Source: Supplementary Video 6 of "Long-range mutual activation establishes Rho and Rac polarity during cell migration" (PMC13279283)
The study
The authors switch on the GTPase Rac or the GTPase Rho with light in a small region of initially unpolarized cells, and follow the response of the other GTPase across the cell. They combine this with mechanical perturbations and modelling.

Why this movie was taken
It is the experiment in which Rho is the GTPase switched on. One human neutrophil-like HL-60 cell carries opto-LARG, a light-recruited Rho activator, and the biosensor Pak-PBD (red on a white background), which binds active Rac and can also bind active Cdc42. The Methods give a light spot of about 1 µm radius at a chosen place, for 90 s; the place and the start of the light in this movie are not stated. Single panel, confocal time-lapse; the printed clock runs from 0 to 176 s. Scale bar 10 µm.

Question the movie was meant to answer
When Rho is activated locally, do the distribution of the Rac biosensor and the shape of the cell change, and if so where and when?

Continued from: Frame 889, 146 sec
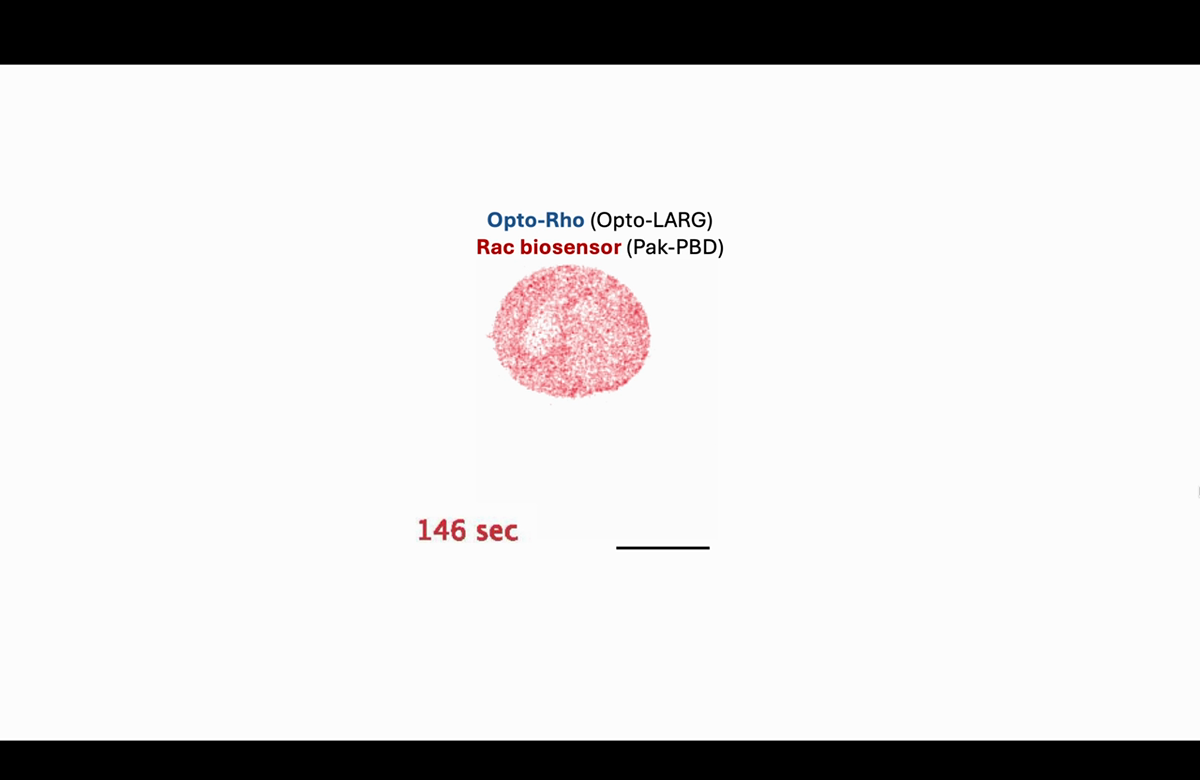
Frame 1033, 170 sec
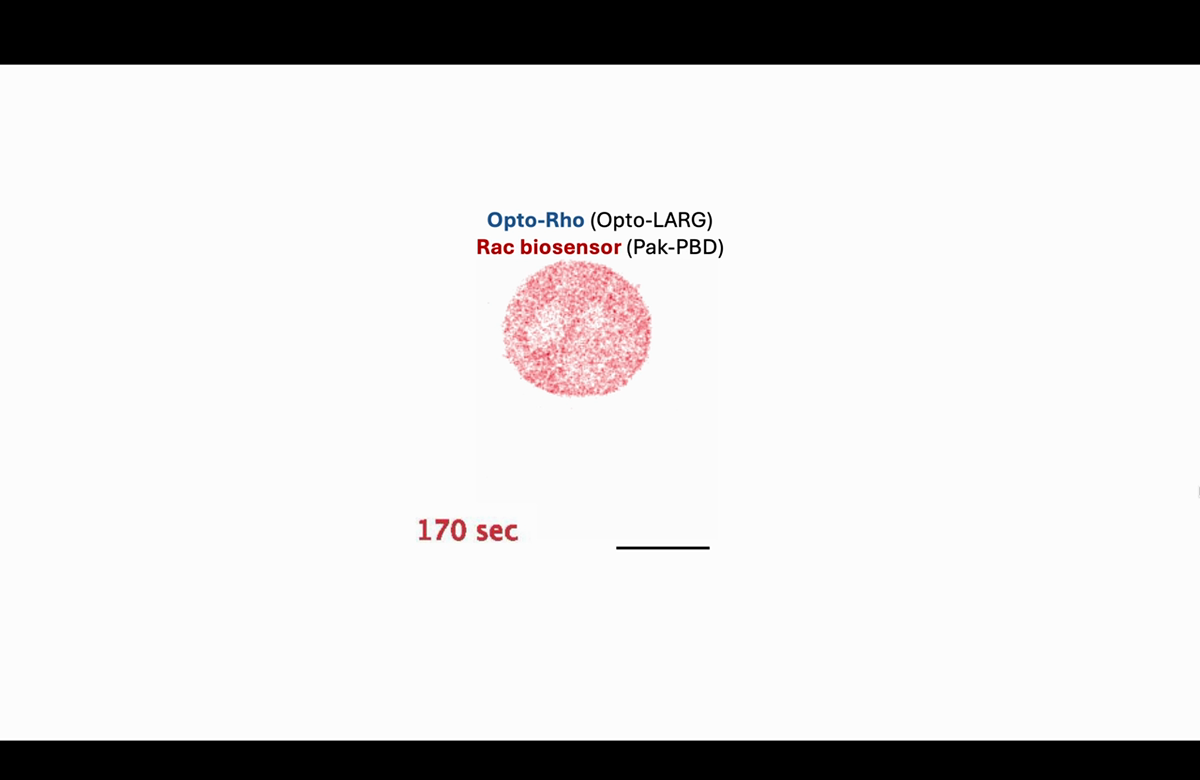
The cell finishes rounding and stays unpolarized, about 50 s after the presumed end of the light. One end of the oval, where a short projection stood at 146 s, draws in by about 1 µm, mostly by 162 s, while the opposite end stays put and the cell widens only slightly across. The projection shrinks as that end withdraws, so it was probably a small attachment or retraction fibre letting go. Even cortical tension could then round the cell without a new Rho-driven rear.

Pak-PBD remains diffuse, with no strong edge band and no lobe; the few tiny points on the margin are probably fibres or filopodia. Two sensor-poor areas are visible again, probably nuclear lobes moving into the confocal plane.

The cell is again nearly round and about 16 µm across, with a footprint some 9% smaller than at the start, so shape and sensor pattern largely recovered. Rac bursts appeared opposite the Rho site only during the light. That supports coupling at a distance, although one cell cannot exclude spontaneous bursts or separate contractile pressure from biochemical signals.

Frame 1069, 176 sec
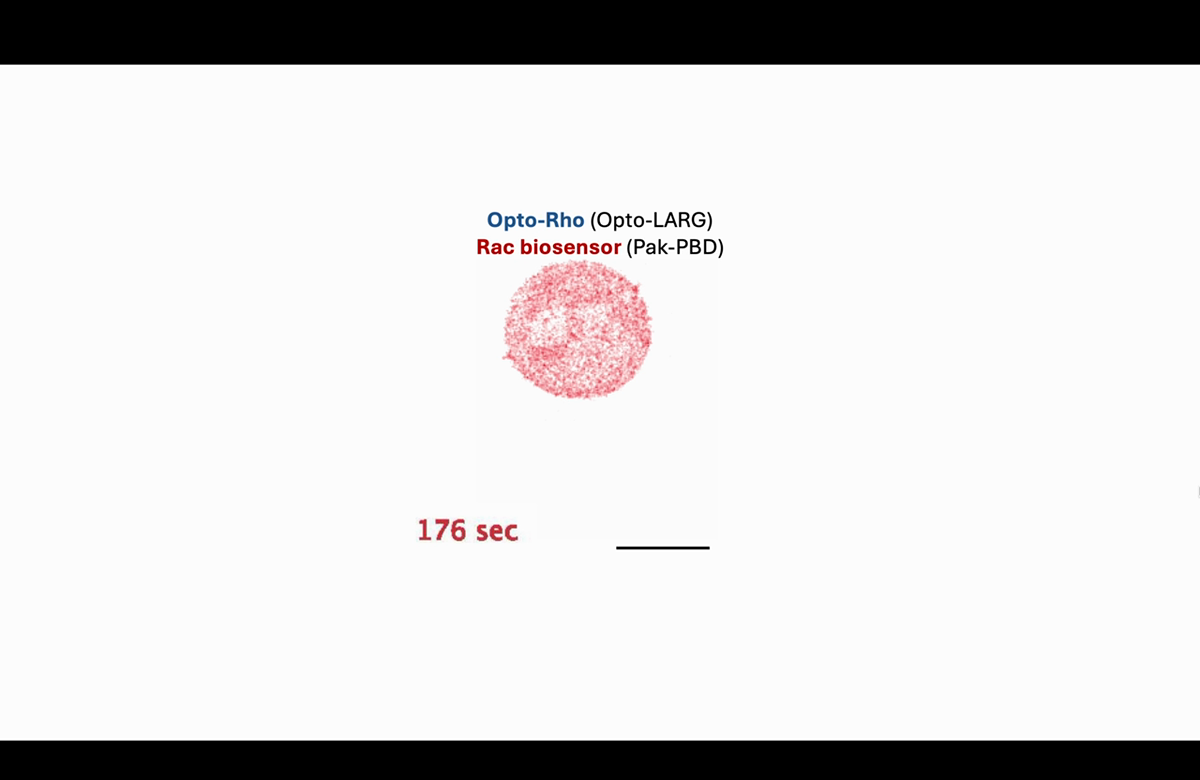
The cell stays round and unpolarized, nearly a minute after the presumed end of the light, and its outline is almost unchanged over these 6 s. Two points on roughly opposite flanks, already faintly present at 170 s, become slightly more distinct but remain under about 1 µm. They are probably filopodia or retraction fibres, and neither widens into a lobe.

Pak-PBD forms no strong edge band. The denser patch beside one sensor-poor nuclear lobe lies inside the cell, so it is more likely thicker cytoplasm between organelles than Rac activity at the cortex.

The movie thus ends with no lasting front or rear. During local Rho activation, the far side bulged twice and showed two clear bursts and a third, weaker rise of Rac (or Cdc42) activity, while the illuminated side retracted. This supports Rho promoting Rac at a distance, but the sensor alone cannot tell whether tension, cortical flow or a diffusing signal carried the effect.

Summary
Front and rear programmes share one cortex in this neutrophil-like cell: Rac drives actin-based protrusion, and Rho drives myosin contraction. For the first half minute the cell was unpolarized, with Pak-PBD diffuse and only small projections turning over. A circle, probably the light site, marked one margin from 34 s until 120–122 s. The opposite margin advanced slightly by 56 s, then threw out a lobe within 2 s, between 60 and 62 s. A Pak-PBD band followed at its edge from 64 s, strong at 68 s and almost gone by 80 s. A second lobe burst out beside it between 78 and 80 s, gained an edge band from 86 s, strongest at 88–92 s, and lost it by 104 s. A third, weaker rise ran along the far edge at 110–116 s without a lobe. The illuminated margin retracted about 1 µm as the first lobe grew, then clearly from 80 s, tapered, and let go by 122 s. The cell then rounded up with largely diffuse sensor through 176 s. Shape and sensor pattern largely recovered, with a footprint about 9% smaller, but position did not: the cell ended 5–6 µm further from the light site. Pressure from Rho-driven contraction probably helped push out the lobes, but myosin and pressure were not imaged.

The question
Partly answered: yes, both change. After presumed local Rho activation, the sensor became enriched on the far side, not at the illuminated margin, in two clear bursts (peaks near 68 s and 88–92 s) and a weaker third (110–116 s). The far edge bulged (62 and 80 s), and the illuminated edge retracted, mostly between 80 and 122 s. The first clear Rac band came about 30 s after the marker appeared. Compared with the frames before 34 s and after 122 s, the timing and place support Rho promoting Rac at a distance. In other opto-LARG cells of this study (Supplementary Video 7 and the second cell of Video 8), blebs also form opposite the light, so the bulges are unlikely to be chance. For the Rac bursts, one cell without an unlit control cannot exclude spontaneous activity. The sensor mainly reads Rac in HL-60 cells but also binds Cdc42 (PMC10553818), and the light timing is inferred from the marker.

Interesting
1. The two lobes appear before their clear edge bands, by about 2–6 s, and their tips advance 1.4–1.9 µm/s, far faster than a lamellipodium. Bleb-like bulging may precede and invite Rac activation, as in confined HL-60 cells, where extension leads Rac by 6–9 s (PMC6805013). Against a simple rule, the far edge was already slightly sensor-richer before the first lobe, and the third rise had no lobe. Moderately sure of the order, unsure of the cause. Test: image membrane, F-actin and Pak-PBD together at higher frame rate, with myosin or Rac inhibited.

2. Each clear Rac burst fades within roughly 10–15 s while the marker is still present, and the three peaks lie about 20–25 s apart. This could reflect delayed inhibition of Rac, which is known in HL-60 cells (PMC10553818), or the rear edge leaving the light: it would have left a 1 µm spot at the marker's centre by about 66 s. Fairly sure of the fading; three peaks in one cell do not establish a rhythm. Test: let the light track the retreating edge, vary its duration, and measure many cells against a membrane control.

3. The rear withdraws mostly after each lobe has begun, and the cell shifts by about 5 µm away from the site between 56 and 146 s without a lasting Rac front. Pressure released into brief lobes, followed by rear collapse and release, may suffice for a step. Confident of the shift and fairly sure of the order, less of the mechanism. Test: image adhesion by interference reflection microscopy, and vary adhesion or block ROCK.

